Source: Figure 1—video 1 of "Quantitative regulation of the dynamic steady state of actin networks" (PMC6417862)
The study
The authors rebuild branched actin networks from purified proteins on laser-printed surface patterns, and combine this with mathematical modelling to study what sets the dimensions of such networks. There are no cells in the movie.

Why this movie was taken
It accompanies measurements of single-filament elongation on patterns of different density. Arrays of spots were made with a 355 nm pulsed laser and coated with 400 nM human WASp-pVCA, a nucleation-promoting factor (NPF) that activates the Arp2/3 complex, which makes filament branches. The mix holds 15 nM Arp2/3 complex, 0.5 µM actin and 1.5 µM human profilin; the caption lists no capping protein and no ADF/Cofilin. Three square patterns are side by side: low, medium and high spot density, left to right. The caption does not give the colours; yellow is most likely labelled actin and magenta the NPF-coated pattern. The printed clock runs from 0 to 2380 s, about 20 s per distinct frame (inferred; some frames are repeats). Scale bar 20 µm.

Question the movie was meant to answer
How do actin filaments grow on patterns of different NPF spot density, and does the density affect the rate at which single filaments elongate?

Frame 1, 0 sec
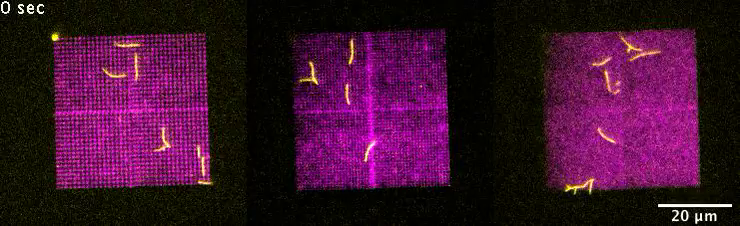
This is a minimal branched-actin system: surface-bound WASp-pVCA activates Arp2/3 complex, which starts a new filament from the side of an existing one. The WH2 (V) motif binds an actin monomer and the CA region binds Arp2/3, so branching needs three partners to meet at the surface: NPF, Arp2/3 and a mother filament. Profilin, in threefold excess over actin, suppresses spontaneous nucleation and directs growth to barbed ends. With no capping protein listed, those ends should keep elongating until monomer runs low. The experiment asks whether NPF density changes that elongation rate as well as nucleation. Density could matter if the surface captures monomers, or if the proline-rich region passes profilin-actin to nearby barbed ends.

Assembly is already under way at clock zero. Each pattern carries only a few separate filaments, several micrometres long, which at 0.5 µM actin probably represents minutes of growth before this frame. Forked filaments on all three patterns suggest that Arp2/3 branching has begun, although simple crossings could look similar. Filaments are found on or at the edge of the NPF, while the surrounding surface is essentially bare. Filament numbers do not yet differ obviously between densities, and with so few, individual ends can still be followed.

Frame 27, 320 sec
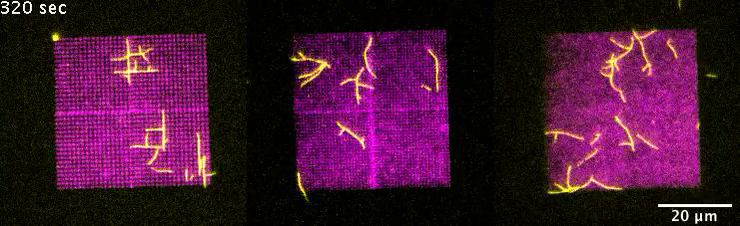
Filaments on the NPF are now both elongating and branching. On the densest pattern, an initially unbranched filament gains several short side shoots from about 180 s, and these lengthen, which strengthens the case for Arp2/3 branching over simple crossings. A separate filament below it grows from about 5.6 to 10.5 µm, or 17 nm/s (some 6 subunits/s). Two filaments on the medium pattern give 14 and 17 nm/s, and one on the sparse pattern about 19 nm/s over the first 100 s. Ends therefore grow alike at all three densities, near the rate expected for uncapped barbed ends at 0.5 µM actin.

Filaments also pivot and bend between frames while staying on the pattern, so their attachment must be weak and reversible, probably many brief NPF-filament contacts. On the sparse pattern, filaments and branches line up with the rows of spots and meet near right angles rather than at the usual ~70°, so the NPF array seems to steer them.

Some filaments arrive ready-made from solution. On the medium pattern, a filament first seen outside is later held at the edge, and another about 11 µm long appears near the right side between 260 and 300 s, far too fast for growth; a 6-7 µm one appears the same way on the dense pattern at 100 s. The dense pattern does not yet carry clearly more filament than the sparse one.

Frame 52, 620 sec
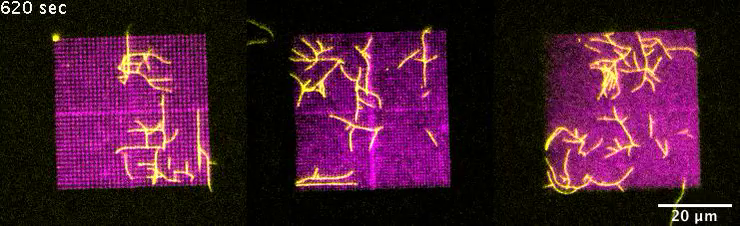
Branching is now feeding itself: every filament lying on NPF offers new sites for Arp2/3, so existing networks ramify. On the sparse pattern the lower network gains side arms that branch again, while the left half, equally coated, stays bare. NPF and Arp2/3 therefore start little without a mother filament, and this scarcity probably limits assembly more than NPF does.

Some mothers come from solution: on the medium pattern, the filament hanging off the lower corner settles along the edge by 420 s, beside a second long strand that appears within about 40 s from 340 s, too fast to have grown there. Network arms on the sparse pattern meet near 520 s and part again, consistent with weak attachment. Sparse filaments still largely follow the spot rows, medium ones do so less, and dense-pattern filaments curve most freely and form the most crowded tangles. The dense pattern now leads in coverage, about 15% against 10% on each of the others.

Elongation remains alike. Sparse-pattern strands lengthen at roughly 15-20 nm/s, a tip running along the medium pattern's lower edge at about 17 nm/s and one along the dense pattern's lower edge at about 15 nm/s. The dense pattern's lead therefore probably comes from more branching or more landings, not from faster ends.

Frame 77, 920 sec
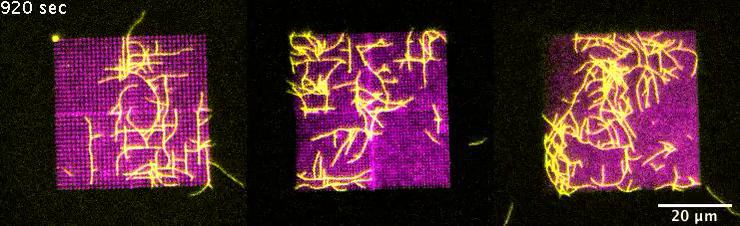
Arrival of a mother filament switches on branching in previously bare NPF, confirming that the coating there was active and lacked only a template. In the left half of the sparse pattern, a filament hooks over the lower edge at 680 s and by 720 s lies about 12 µm long along a spot row, so it landed from solution. From about 820 s it bears short side branches at near right angles. A second filament, more than 10 µm long, appears at 700 s as an arc between the sparse pattern's two networks, also too fast for growth, and shoots form on it too. On the dense pattern, a filament hanging off the lower right edge settles along it by 700 s and later carries shoots.

Established networks ramify faster because they offer more template. A strand entering at the dense pattern's left edge from 660 s links its two clusters by about 780 s, and the medium pattern's central networks join. The landed arc lies across the sparse rows, so steering by spot rows is only partial.

Two free tails outside the sparse pattern stay unbranched, confining branching to NPF, yet lengthen at about 18 nm/s, as fast as ends on the NPF. Surface-bound pVCA therefore gives no visible boost to elongation here, although dense WAVE1 surfaces do elsewhere [PMC5753033]. Growth shows no slowdown: a sparse-pattern strand still advances at about 16-17 nm/s, so monomer is probably not yet limiting.

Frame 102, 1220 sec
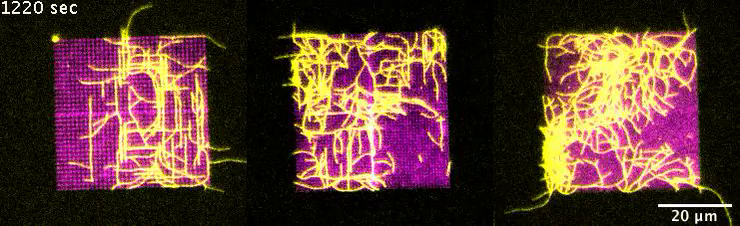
Autocatalytic branching now dominates: each branch is template for the next, so established networks thicken faster than they spread. The dense pattern's core goes from resolvable filaments to an almost continuous mat. Its front advances into bare NPF only a few micrometres, as expected if spreading depends on elongating tips at 15-19 nm/s. Many front filaments point toward the bare zone, suggesting that barbed ends lead. Below it, scattered filaments ramify into a fan, but a bare diagonal band remains, so NPF is still waiting for template.

Template alone may not suffice at once. A roughly 10 µm filament lands at the dense pattern's upper left by 1060 s and stays almost unbranched, perhaps because it lies partly off the pattern and keeps swinging. The NPF signal there is under half the pattern's mean, but the medium pattern's upper left is equally dim and is already crowded, so weak coating alone is an unlikely reason.

On the sparse pattern, new filaments fill neighbouring spot rows as long parallel strands, strengthening the case for steering. One such arm heads into the bare left strip at about 15 nm/s, so elongation has not stalled, although crowding hides single ends in the dense core. Coverage is now about 40% on the sparse, 48% on the medium and 63% on the dense pattern.

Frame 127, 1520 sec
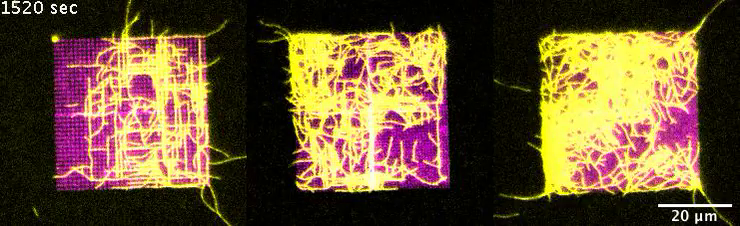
Branching on the densest pattern now approaches full coverage: the core mat has spread across most of the NPF, and networks converging from both sides have reduced the bare diagonal band to a wedge at the right margin. At 15-19 nm/s each tip covers about 5 µm in 300 s, so two facing fronts, each replenished by new branches, can close several micrometres without faster elongation.

The dense pattern's upper left, slow to start, is crossed and divided by branches by 1460-1520 s, though gaps remain, so its coating is active and the slow start was probably a lag. A filament about 7-10 µm long reaches that edge by 1360-1380 s and is drawn in over the next minute, so solution still supplies possible mothers.

On the medium pattern, short filaments enter the bare lower-right quadrant. The sparse pattern's left strip stays largely empty, but a row-guided arm crosses it to the pattern's edge by about 1400 s, at about 17 nm/s from 960 s onward. Ends there thus keep the pace measured earlier, and monomer is not depleted.

Coverage, about 60, 71 and 85%, ranks with NPF density, though chance seeding contributes. Saturated signal hides actin mass. With ends growing alike, the ranking points to branching and landing rather than elongation.

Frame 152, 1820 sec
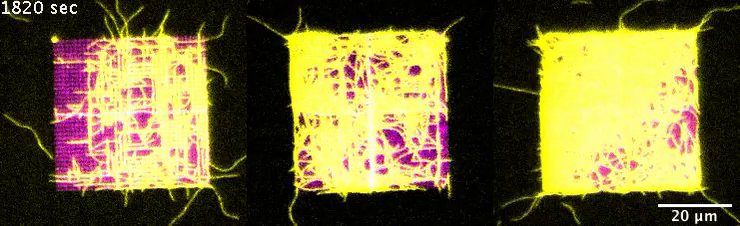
Branching has shifted from invading bare NPF to filling its own gaps: tips cross an open area, meet other filaments and divide it into cells, whose borders then serve as template. On the medium pattern, filaments enter the lower-right quadrant from above and below, partition it by about 1660 s, and the holes shrink by 1820 s. A long filament just inside its right edge still borders a largely bare strip, so local branching remains slow or chance-driven, perhaps limited by 15 nM Arp2/3.

The dense pattern's upper left becomes nearly continuous by 1720 s, and only small openings survive lower right. Sparse networks thicken and send more row-aligned arms across the left strip to its edge.

More tails now protrude beyond the sparse pattern and remain unbranched, fitting uncapped growth away from surface-activated Arp2/3. A free filament beside the left strip is another potential mother. Coverage shows no stall, but saturation hides any slowing of mass gain, and single ends inside the patterns can no longer be followed.

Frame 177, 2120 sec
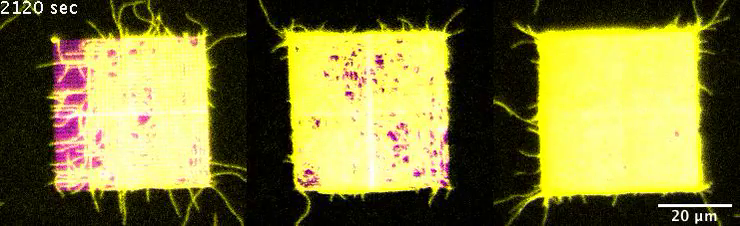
Branching on the densest pattern has now filled essentially all the NPF: its last openings break into pinholes by about 2020 s and almost vanish by 2060 s. Further addition there would thicken the network, but saturation hides it. The medium pattern is still closing its gaps, including the right-edge strip, which filaments cross and divide from about 1840 s, so that delay was a lag rather than a failure to branch. Larger holes split before shrinking, as expected when short branches need only span to a neighbour.

The sparse network becomes nearly continuous, yet its left strip keeps a sharp, row-aligned border. Arms cross the strip to the edge and bear side arms, often near right angles, so it is active; spot rows probably favour thickening along existing strands over sideways advance.

More unbranched filaments fringe all three patterns, suggesting uncapped ends still find monomer. Coverage still ranks with density, about 92, 98 and 100%, but this reflects branching and landing as well as elongation, so it is not a measure of single-filament rate.

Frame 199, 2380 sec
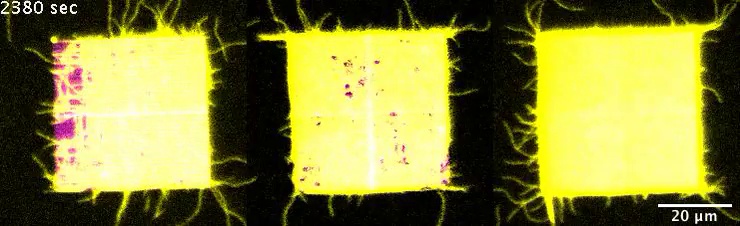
Branching is finishing its slowest task, filling the last bare NPF. In the sparse pattern's left strip, filaments crossing to the edge serve as template from several sides: compartments divide and shrink, the lower half largely fills, and two main gaps remain at 2380 s. The row-aligned border breaks up in the lower half but survives beside the gaps, so spot rows probably delayed sideways spread without blocking it. The medium pattern keeps scattered pinholes that fluctuate but decline overall; the dense pattern is full.

Uncapped filaments fringe the edges in greater number, most clearly around the medium pattern and along the dense pattern's left edge, where they swing and cross while their bases stay at the edge. At the medium pattern's upper left corner, filaments splay apart and gather again into one thick spike several times, so the spike is a loose, reversible bundle; the dense pattern's lower left corner holds a similar, steadier one. A loose piece about 3 µm long appears beside the medium pattern at 2300 s, and by 2340 s a filament about 9 µm long is attached to the edge there, too fast for growth. It was probably a free filament sinking into the imaged layer and being captured.

Completion thus follows NPF density, about 98, 99.7 and 100% covered, through branching and chance landing. Early ends grew at similar rates on all three patterns, so faster elongation is not needed to explain the order.

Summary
Surface-bound WASp-pVCA activates Arp2/3 complex to branch new filaments from existing ones, so NPF, Arp2/3 and a mother filament must meet. Profilin limits spontaneous nucleation, and without listed capping protein barbed ends can keep elongating. At 0 s each pattern holds only a few filaments. By 320-620 s they elongate and ramify, while much equally coated NPF stays bare for want of template. Filaments several micrometres long also land from solution on all three patterns; one that lands on bare sparse NPF at 680-720 s gains side branches by 920 s. By 1220 s, with each branch serving as template, networks thicken strongly and fronts enter bare NPF. From about 1520 s the filaments mainly divide and fill gaps. Half coverage comes at about 1080 s on the dense, 1260 s on the medium and 1400 s on the sparse pattern. The dense pattern is essentially full by 2060 s; at 2380 s the medium pattern keeps pinholes and the sparse pattern has gaps in its left strip. Unbranched filaments increasingly fringe all three patterns, so branching stays confined to NPF. Saturated signal hides late gains in actin mass.

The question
Filaments grow by barbed-end elongation and autocatalytic branching on NPF. Single-filament elongation shows no clear dependence on density: early filaments grow at about 15-18 nm/s on the dense pattern, 14-17 on the medium and 15-19 on the sparse, some 6 subunits/s. Free tails beyond the sparse pattern lengthen at about 18 nm/s, so being on NPF gives no visible boost either, and a sparse-pattern arm still advances at about 17 nm/s between 960 and 1360 s, so monomer was not running out. With only a few filaments per pattern, a difference of perhaps a fifth could be missed. Elsewhere, densely coated WAVE1 surfaces sped up elongation several-fold [PMC5753033]; here the coating may be too sparse, or excess profilin may compete, which is a guess. What does differ is network build-up. Coverage doubles in about 230 s on the medium and dense patterns but about 320 s on the sparse one (200-800 s). With equal elongation, that points to less branching or landing at low density, though one pattern per density cannot exclude chance seeding.

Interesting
First, branching on bare NPF waits for template: a landed filament starts it on the sparse pattern (680-920 s), and similar landings occur on the medium (280-340 s) and dense (100 s) patterns. I am fairly sure. Adding short preformed filaments at different doses should shorten the lag and reduce the effect of chance seeding.

Second, filaments follow spot rows in a graded way. At 600 s about 72% of filament length on the sparse pattern lies within 15° of the rows, 60% on the medium and 43% on the dense, against 33% by chance, and sparse filaments meet near right angles, unlike the usual ~70° branch. Repeated NPF contacts may bend or capture them, so adhesion geometry could shape network architecture. The alignment is clear, the mechanism a guess. Rotating the array, changing spot spacing or using pVCA lacking its actin-binding V motif would test it.

Third, thick spikes form at medium and dense corners by 2380 s although no crosslinker is listed. The medium one repeatedly splays into separate filaments and gathers again (2280-2380 s), so it is probably a loose bundle. Methylcellulose, common in such imaging buffers, and magnesium can bundle actin without crosslinkers [PMC3281059]; whether methylcellulose was used here is not stated in the caption. Imaging with and without it, or at lower magnesium, would tell.

